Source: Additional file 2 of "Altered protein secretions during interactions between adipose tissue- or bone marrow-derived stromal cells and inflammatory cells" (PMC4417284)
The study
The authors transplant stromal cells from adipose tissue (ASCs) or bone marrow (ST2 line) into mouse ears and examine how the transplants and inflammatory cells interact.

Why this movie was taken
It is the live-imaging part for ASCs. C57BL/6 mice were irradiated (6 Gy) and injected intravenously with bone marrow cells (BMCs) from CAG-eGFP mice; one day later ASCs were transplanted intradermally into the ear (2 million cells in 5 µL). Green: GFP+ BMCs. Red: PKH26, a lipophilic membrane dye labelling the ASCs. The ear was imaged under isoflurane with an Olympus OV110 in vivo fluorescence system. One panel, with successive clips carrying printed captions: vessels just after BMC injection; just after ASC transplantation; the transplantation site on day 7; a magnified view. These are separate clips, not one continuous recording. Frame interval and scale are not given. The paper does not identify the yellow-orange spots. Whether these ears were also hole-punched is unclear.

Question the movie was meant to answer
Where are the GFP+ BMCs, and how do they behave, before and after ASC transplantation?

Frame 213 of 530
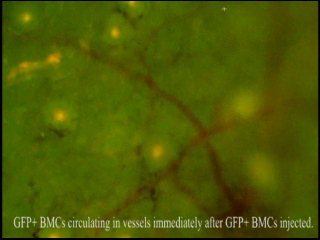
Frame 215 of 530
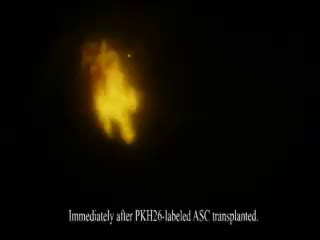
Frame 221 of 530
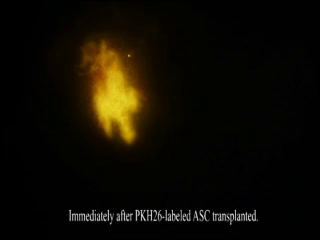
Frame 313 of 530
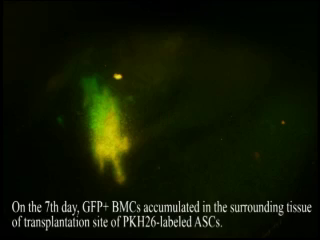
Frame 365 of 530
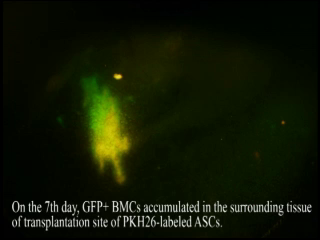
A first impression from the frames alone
GFP is strongest where PKH26 was thin at injection and is nearly gone by day 7. Seen: just after injection the wispy end carries dim PKH26; by day 7 that end and one flank are GFP-dominant and nearly PKH26-free, while the dense body and prongs keep PKH26. The pattern is lopsided, not a ring. Inference: leukocytes may enter and clear sparse ASCs first, giving a clearance front moving into the dense core. Alternatives are needle-track injury, a vessel on that side, ASC departure or dye dilution. The clips are separate stills, so the sequence is not observed.

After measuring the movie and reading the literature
Blood-derived cells gather at one graft end
In one mouse ear, a week after stromal cells were injected, marrow-derived green cells were densest on the upper left of the graft, but the pictures do not show that thinly grafted cells were cleared first, and injection-related inflammation is a likelier, untested cause.

The tests that would decide the cause cannot be run: needle direction is unrecorded, exposures are unmatched, and this graft was not sectioned. What follows concerns one graft at two times.

The one-sided green is real. On day 7, at equal red, green is 164 on the upper left, 126 on the upper right and 103-106 below, and the order does not depend on the bleed-through correction.

The rule 'most GFP where the graft was thin' fails. Freshly injected dye already appears green at 0.54-0.89 of red, so yellow in the body does not mean GFP is absent. Raw green peaks in the body; corrected green peaks on a flank with moderate dye, mapped to intermediate initial dye. The faint green tip maps mostly beyond the original graft. The prongs, also thin at their edges, carry little extra green.

Whether dye was lost selectively at the wispy end is unresolved. Landmark alignment gives nearly equal retention (0.52-0.64 there, 0.58-0.67 in prongs), and the same code finds a synthetic loss; but rigid alignments and a gamma-corrected faint bin show greater upper-left loss.

The paper's split-channel panels are more telling, though read only by eye. In 2 of 2 other day-7 grafts PKH26 stays bright where GFP is dense, and GFP extends past the upper end of the dye. In the ASC graft with long thin prongs, the prongs keep dye and have little GFP. One of one saline ear shows a slanted upper-left streak. This is close to the refutation the first reader asked for, without a recorded needle track.

Not everything fits an entry-track account. On day 1 the brightest GFP is near the upper end in the ASC graft but in the lower core of the ST2 graft; both later have their brightest GFP in the body; the day-3 graft of Fig 1C has a differently directed streak; saline responses are weaker. I therefore hold general graft infiltration plus local injection-related recruitment at about 50%, regional supply at 20%, and the clearance front at 8%.

Infiltration and presumed phagocytosis are already the authors' account. The nearest outside paper, PMC4445497, shows that membrane dye from injected ASCs moves into host macrophages, so remaining or missing dye does not report living cells. What is left is an undescribed asymmetry in one ear. Recorded needle direction, matched exposures, vehicle controls and sections across the boundary would settle it.

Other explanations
1. Leukocytes clear sparse ASCs first, as a front into the core (about 8%). For: green-dominant, dye-poor upper end; two rigid alignments and the faint gamma bin show extra upper-left loss. Against: in 2 of 2 other grafts PKH26 remains bright at day 7 where GFP is dense; in Fig 1D thin prongs keep dye with little GFP (1 of 1 graft with long prongs); movie prongs are low in GFP; excess-retention rho is -0.12 to 0.12 in affine fits, 0.26 and 0.49 in rigid ones, none of the sign selective clearance predicts beyond -0.12, whereas the synthetic loss gives -0.51.
2. Regional supply (vessel, proximal ear side) (about 20%). For: upper side in several panels. Against: no vessel resolved; Fig 1E day 1.
3. Display or bleed-through alone (about 7%). Against: asymmetry at matched red persists for every coefficient 0-1.0.
4. ASC departure, graft contraction, dye dilution or focus (about 15% as main cause of the low upper red): not separable with two unmatched clips. They do not by themselves explain extra green.

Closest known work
Nearest: PMC4445497 (opened by passages). Membrane-dyed human ASCs injected in mice draw robust macrophage infiltrates; much dye ends up inside host macrophages and persists even with devitalized cells; over 95% of cells lost by 3 weeks. Same: ASC graft, infiltration, clearance. Differs: xenogeneic, sections, no one-sidedness in passages read. Left as new: only an undescribed one-sided GFP pattern in a single graft.
PMC4417284 (source, opened): same experiment, infiltration and proposed phagocytosis; no spatial analysis.
PMC4358825 (opened by passages): MSC label ends up in bystander macrophages; differs in 19F label and intramuscular site.
PMC3280984 (opened by passages): sham needle injection in mouse ear dermis recruits early neutrophils transiently; differs in time (1 h) and no graft.
PMC4865731 (not opened; abstract opening): macrophages phagocytose apoptotic, not viable, labelled MSCs.

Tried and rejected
Similarity fit on red (scale 0.73) left a prong tip outside the contour; replaced by landmark and two optimised affine fits. Rigid no-shrink shifts change retention strongly, so no firm retention map is claimed. Bleed coefficients 0-1.0 without registration keep the asymmetry but move the raw peak into the body at 0. Figures could not be measured numerically because /data holds only movies; figure readings are by eye. Checks failed technically. Literature searches found no match for density-dependent or polar clearance of dermal ASC grafts in titles and openings; that is not proof of absence.

